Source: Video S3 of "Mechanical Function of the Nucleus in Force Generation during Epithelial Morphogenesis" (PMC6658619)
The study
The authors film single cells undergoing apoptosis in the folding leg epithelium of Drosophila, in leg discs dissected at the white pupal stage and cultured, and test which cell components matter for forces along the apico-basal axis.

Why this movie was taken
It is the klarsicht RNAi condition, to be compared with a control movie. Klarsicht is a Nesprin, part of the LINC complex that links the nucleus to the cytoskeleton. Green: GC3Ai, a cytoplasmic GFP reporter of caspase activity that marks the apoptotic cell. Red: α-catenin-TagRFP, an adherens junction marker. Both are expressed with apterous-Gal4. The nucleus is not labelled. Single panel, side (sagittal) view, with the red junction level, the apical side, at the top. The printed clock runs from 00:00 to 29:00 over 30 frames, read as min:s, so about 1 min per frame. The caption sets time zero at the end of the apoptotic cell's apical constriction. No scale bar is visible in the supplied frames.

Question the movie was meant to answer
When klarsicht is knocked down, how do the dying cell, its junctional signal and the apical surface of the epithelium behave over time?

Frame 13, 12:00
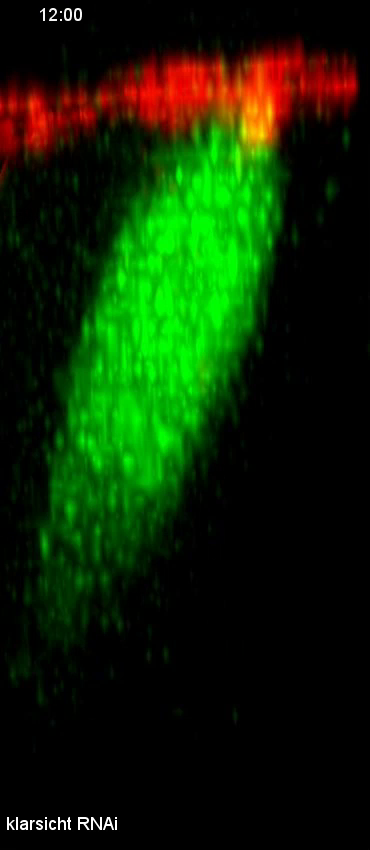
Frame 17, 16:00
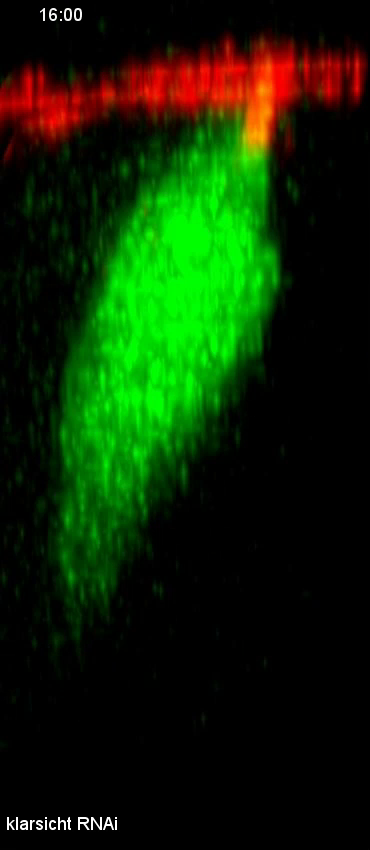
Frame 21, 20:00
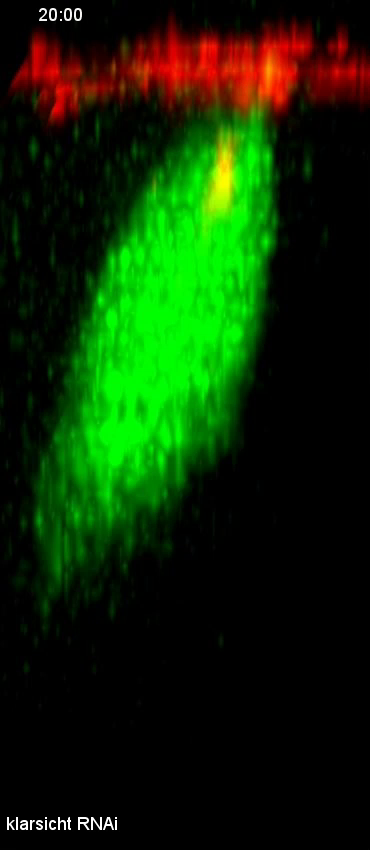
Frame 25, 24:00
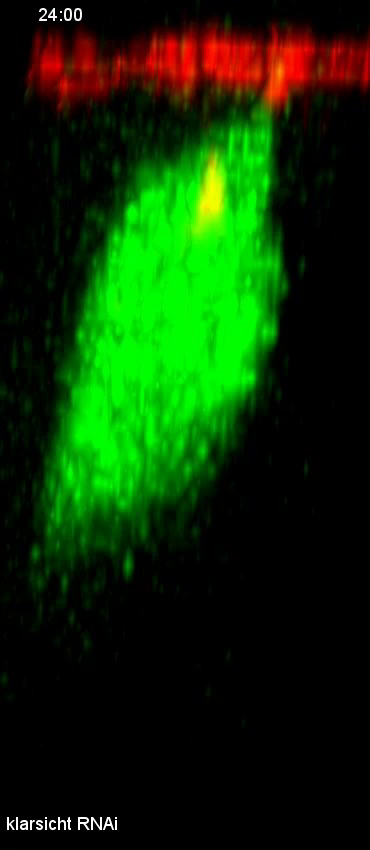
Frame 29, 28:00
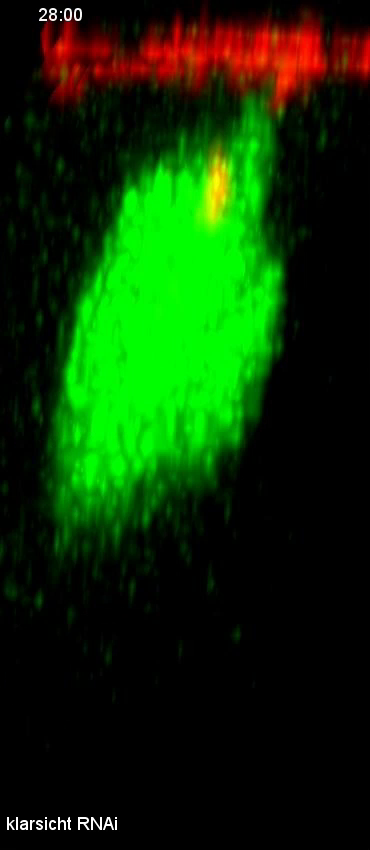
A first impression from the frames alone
The junction divides: one α-catenin patch leaves the layer and sinks through a nearly stationary cell body. In the frames the stalk is continuous with the layer at 17:00, thinly joined at 18:00 and separate from 19:00. The patch then sinks to about 23:00 while the body barely moves and the surface stays flat. Something therefore seems to move it relative to the cytoplasm. If that is the apico-basal myosin cable known from this tissue, klarsicht knockdown leaves pulling intact and the failure lies in holding the junction to the surface. Endocytosis or junction disassembly followed by transport is an alternative. The study's control also ends with an internal patch, so the unusual part is separation without a preceding dip.

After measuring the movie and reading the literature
Dying cell's junction detaches normally without surface dip
In one fly leg cell dying without Klarsicht, the concentrated junction spot comes off the tissue surface and moves a short way into the cell while the surface stays flat; the paper already marks this detachment as normal, and it also happens in its control and talin-knockdown movies.

When a cell dies in the folding fly leg, its apex closes to a point rich in adherens junction protein. In normal tissue a myosin cable grows down from that point, the surface dips briefly, and the junction comes off the surface and ends inside the dying cell. The first reader saw the last step in a cell lacking Klarsicht and asked whether it betrays a failure to hold the junction in place. The tests that would decide the cause, myosin imaging and laser cutting in this condition, cannot be run here.

The observation is real in the one cell filmed. The red stalk is joined to the layer until about 17:00, held by a faint seam at 18:00 and free at 19:00; red signal in the gap falls to 2-3% of the patch by 22:00-23:00. Between 17:00 and 23:00 the patch centroid moves about 70 pixels basally against a body outline whose midpoint stays within 10. Two other body measures reduce this to about 50 and 58 pixels, and for 19:00-23:00 alone one leaves only 23. All track the outline of a saturating green signal, not the cytoplasm. The layer also rises about 21 pixels and changes tilt. The patch partly returns after 23:00. No dip beyond noise precedes separation, while the same measure picks up the control's dip.

The interpretation fares less well. Detachment into the cell occurs in 3 of 3 other junction-labelled movies: wild type with myosin, control and talin RNAi. Talin RNAi also detaches without a dip, so that combination is not particular to klarsicht. Control separates at roughly 19:30-21:40, so 18-19 min here is not clearly early, at one cell each. Movement after release cannot show that force was normal before it. An anchoring failure is not supported; that the patch moves relative to the outline is.

The paper already says so. The Video S3 legend states that the junctional accumulation 'detaches normally (star)' with no surface deformation. Figure 3G shows this cell at 25', and its scheme draws both the internal patch and the stub left on the layer. Figure 5F says the same for talin RNAi.

The best description is ordinary end-stage junction internalisation; attached myosin is an inference. Disassembly or endocytosis remains open, because overexpressed alpha-catenin cannot report an intact junction. A link outside the view is unlikely, since the differently tilted rendering in Figure 3G keeps the gap. What is left as new is the displacement and partial return in one cell, uncompared with control, and of low interest.

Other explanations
These concern cause and overlap with the description above, so they do not sum with it.
1. The reader's reading: pulling intact, holding of the junction fails (about 7%). For: the patch moves relative to the outline. Against: detachment is the end point in 3 of 3 other junction-labelled movies, timing is close to the one control, and the paper ties the missing dip to loss of basal nuclear positioning. Movement after release does not measure force before it.
2. Disassembly or endocytosis followed by transport, as the route of internalisation (about 15%). For: PMC2657781 reports junction components redistributed in apoptosis, with D-alpha-catenin still at the surface early, at lower levels. Against: the patch stays one compact rod about 70-85 px long. Overexpressed a-catenin-TagRFP cannot tell an intact junction from a shed cluster. Untested.
3. Projection, drift or the cell leaving the view (about 5% for the whole effect). For: layer tilt and height change at frames 19-24, and a link outside the view is not excluded. Against: displacement is two to three times the layer shift, and Figure 3G shows this cell at 25' in a differently tilted rendering with the gap still there.
4. Patch fixed while the body slides past (under 5%). Against: outline midpoint constant within about 10 px in f18-f24. For, weakly: the template match does show the body pattern moving, but basally, in the same direction as the patch.

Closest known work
PMC6658619 (source, opened): nearest. Same movie, same event, same statement that detachment is normal while the dip is absent. Left as new: only the patch displacement relative to the body outline and its partial return, in one cell.
PMC2657781 (opened): adherens junction components redistribute and are presumably degraded in apoptotic Drosophila embryo cells; fixed embryos, no single-cell descent.
PMC6609679 (opened): apico-basal force in EMT cells; the words searched gave nothing on junction detachment.
PMC9233712 and PMC12402285 (not opened, listed): microtubule disassembly in notum extrusion and myosin in amnioserosa delamination; related only.
Monier et al. 2015 (Nature), cited by the source for the cable and dip, did not come up in the searches.

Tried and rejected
Layer drift as the whole explanation: rejected, layer 21 px against patch about 50-70 px relative to the body. Red fading or green bleed-through: rejected. First notch measure: discarded, it missed the visible control V. Second version detects it but has a biased control baseline. Automatic layer edge in talin RNAi failed in most frames, and a check segmentation merges patch and layer before frame 31; its distances are also not monotonic (102 at f34, 91 at f37), so the images carry that claim. Control frames 10-15 in a check were truncated; separation timing there is by eye. Premature detachment: not seen, n = 1 per condition.

